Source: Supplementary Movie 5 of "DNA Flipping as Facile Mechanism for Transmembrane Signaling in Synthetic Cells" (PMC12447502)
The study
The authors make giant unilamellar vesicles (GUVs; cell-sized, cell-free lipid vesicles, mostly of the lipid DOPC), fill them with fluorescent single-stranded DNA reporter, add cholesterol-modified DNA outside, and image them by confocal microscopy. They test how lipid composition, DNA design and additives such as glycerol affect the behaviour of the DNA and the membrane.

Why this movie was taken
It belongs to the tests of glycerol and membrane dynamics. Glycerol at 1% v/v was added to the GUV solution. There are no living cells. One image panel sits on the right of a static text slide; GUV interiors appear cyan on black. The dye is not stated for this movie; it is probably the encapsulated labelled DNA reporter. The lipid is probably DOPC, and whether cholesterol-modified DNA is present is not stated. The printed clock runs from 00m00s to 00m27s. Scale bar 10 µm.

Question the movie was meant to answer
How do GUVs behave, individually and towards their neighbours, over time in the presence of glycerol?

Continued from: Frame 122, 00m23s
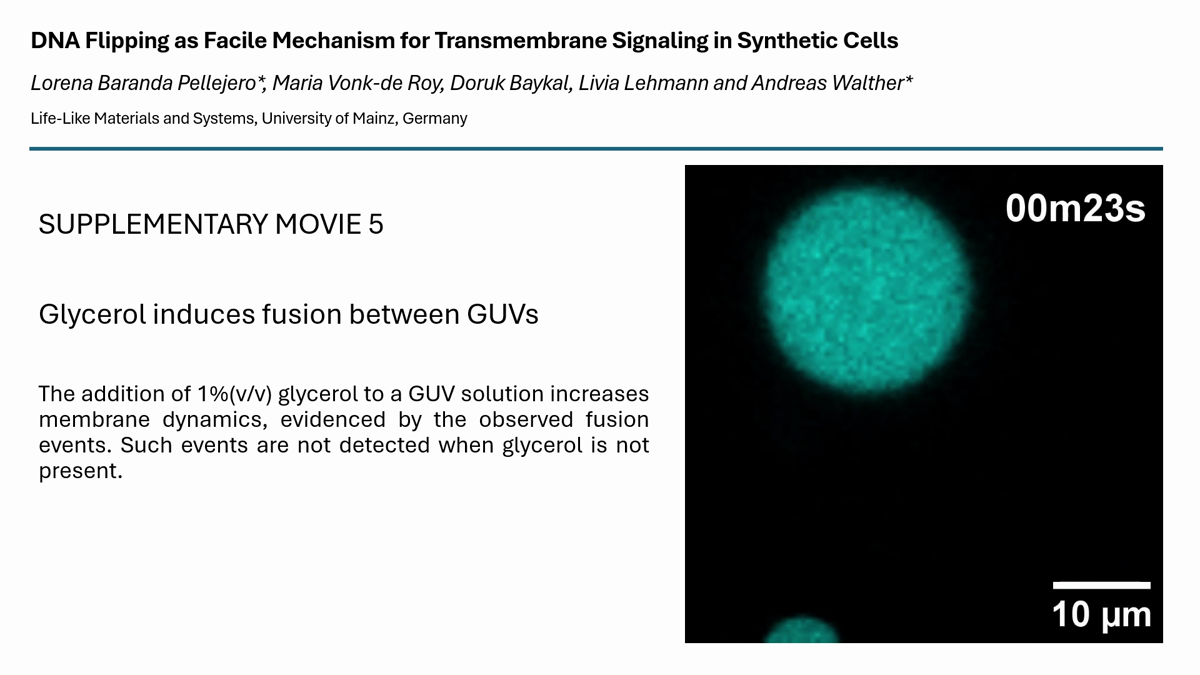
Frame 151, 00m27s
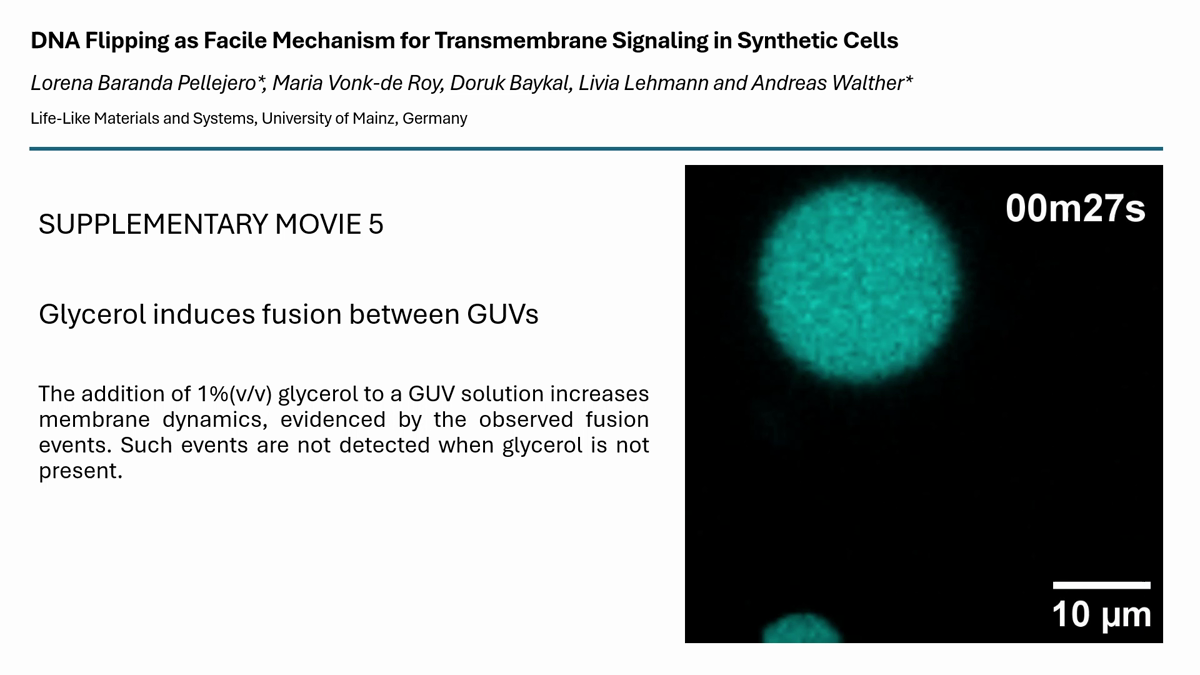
The fused vesicle ends the movie as one sealed compartment: over these last four seconds it stays round and evenly filled. Its cross-section narrows further, from about 21 to 20 µm, but ever more slowly, and almost stops by the end. Since 00m19s the width has fallen about 8%. Drift to a section some 4 µm off the equator would explain it. True shrinkage would have removed over a fifth of the volume, and water loss to glycerol alone should then have made the retained probable DNA reporter clearly brighter, which it is not. A slow leak of whole solution would leave brightness unchanged, so it cannot be strictly excluded, although no plume appears outside. The reporter still fills the lumen without gathering at a rim, so no flipping of cholesterol-DNA is seen either.

Both vesicles drift by about 1 µm or less and remain 24 to 25 µm apart, too far for their bilayers to touch. A very faint patch below the fused vesicle brightens slightly and may be a small out-of-focus vesicle, but cannot be identified as the lost satellite.

The movie thus supports two rapid mergers, then mixing, rounding and rest. Linking them to glycerol depends on the authors' statement that no fusion was detected without it; how glycerol lowers the barrier, perhaps through hydration or lipid packing, is not shown.

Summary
Giant vesicles are sealed lipid compartments. Hydration repulsion and bending costs normally resist their fusion, which requires bilayers to meet, join and open a pore. From 00m00s to the first 00m11s frames, the vesicles drifted while keeping separate, filled lumens. At 00m05s to 00m06s the 13 µm vesicle met its neighbour at the field's edge, then parted from it unfused. The lone vesicle faded and returned by moving through the optical section. Later within 00m11s, the lone 7 µm and 13 µm vesicles were replaced by one seamless oval, most likely by fusion. By 00m12s the oval and the largest vesicle had become one compartment, with a smooth brightness gradient that suggests contents still mixing. By 00m15s it had become an evenly filled sphere about 22 µm across, as expected when membrane tension and bending elasticity relax a fused shape. It remained closed to 00m27s without a detectable leak. Its later narrowing to about 20 µm probably reflects movement in depth, though volume loss remains possible. No stalk or pore was resolved.

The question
The movie answers partly. With glycerol, individual vesicles stay round and retain their contents, while some neighbours merge rapidly, mix, round up and rest. The frames at 00m08s and 00m11s show separate lumens giving way to an oval; those at 00m12s and 00m15s show the second merger and rounding; 00m19s and 00m27s show continued closure. Fusion is well supported, but inferred from lumens because the bilayers are unlabelled. Closeness alone was insufficient: small clustered vesicles stayed separate for at least 11 s, and the 13 µm vesicle left one contact unfused. One field without a control cannot show that glycerol causes fusion; the slide states that none was detected without it. In the authors' Movie 1, whose slide mentions no glycerol, two large vesicles lie against each other without merging, but that sample carries cholesterol-DNA and is not a matched control. Mechanism and frequency remain unknown.

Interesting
First, another vesicle may have joined. The 13 µm vesicle's neighbour at the field's edge, roughly 12 µm across, vanished during the first merger. The three main vesicles would make a sphere of about 21 µm, and all four would make about 22 µm, the size seen. Confidence is low to moderate, because small errors in section width or depth could give the same excess. Fast volumetric imaging with differently labelled lumens would identify the partners.

Second, two mergers occurred about a second apart. Slack bilayer after the first might ease the next: in other vesicles, membrane tension inhibits the early lipid-mixing step (PMC7615193). Local flow bringing vesicles together could suffice. Confidence is low. Micropipette control of tension and gap would test this, using pairs of fresh and newly fused vesicles.

Third, fusion should leave surplus bilayer, nearly 20% for the three main vesicles and more if a fourth joined, yet the product looks spherical. Membrane may be stored in tubes or internal vesicles, or shed; gaining water could also use up some slack. Confidence is moderate that a surplus arose, low about its fate. Membrane dye, three-dimensional imaging and area measurement by micropipette would tell.

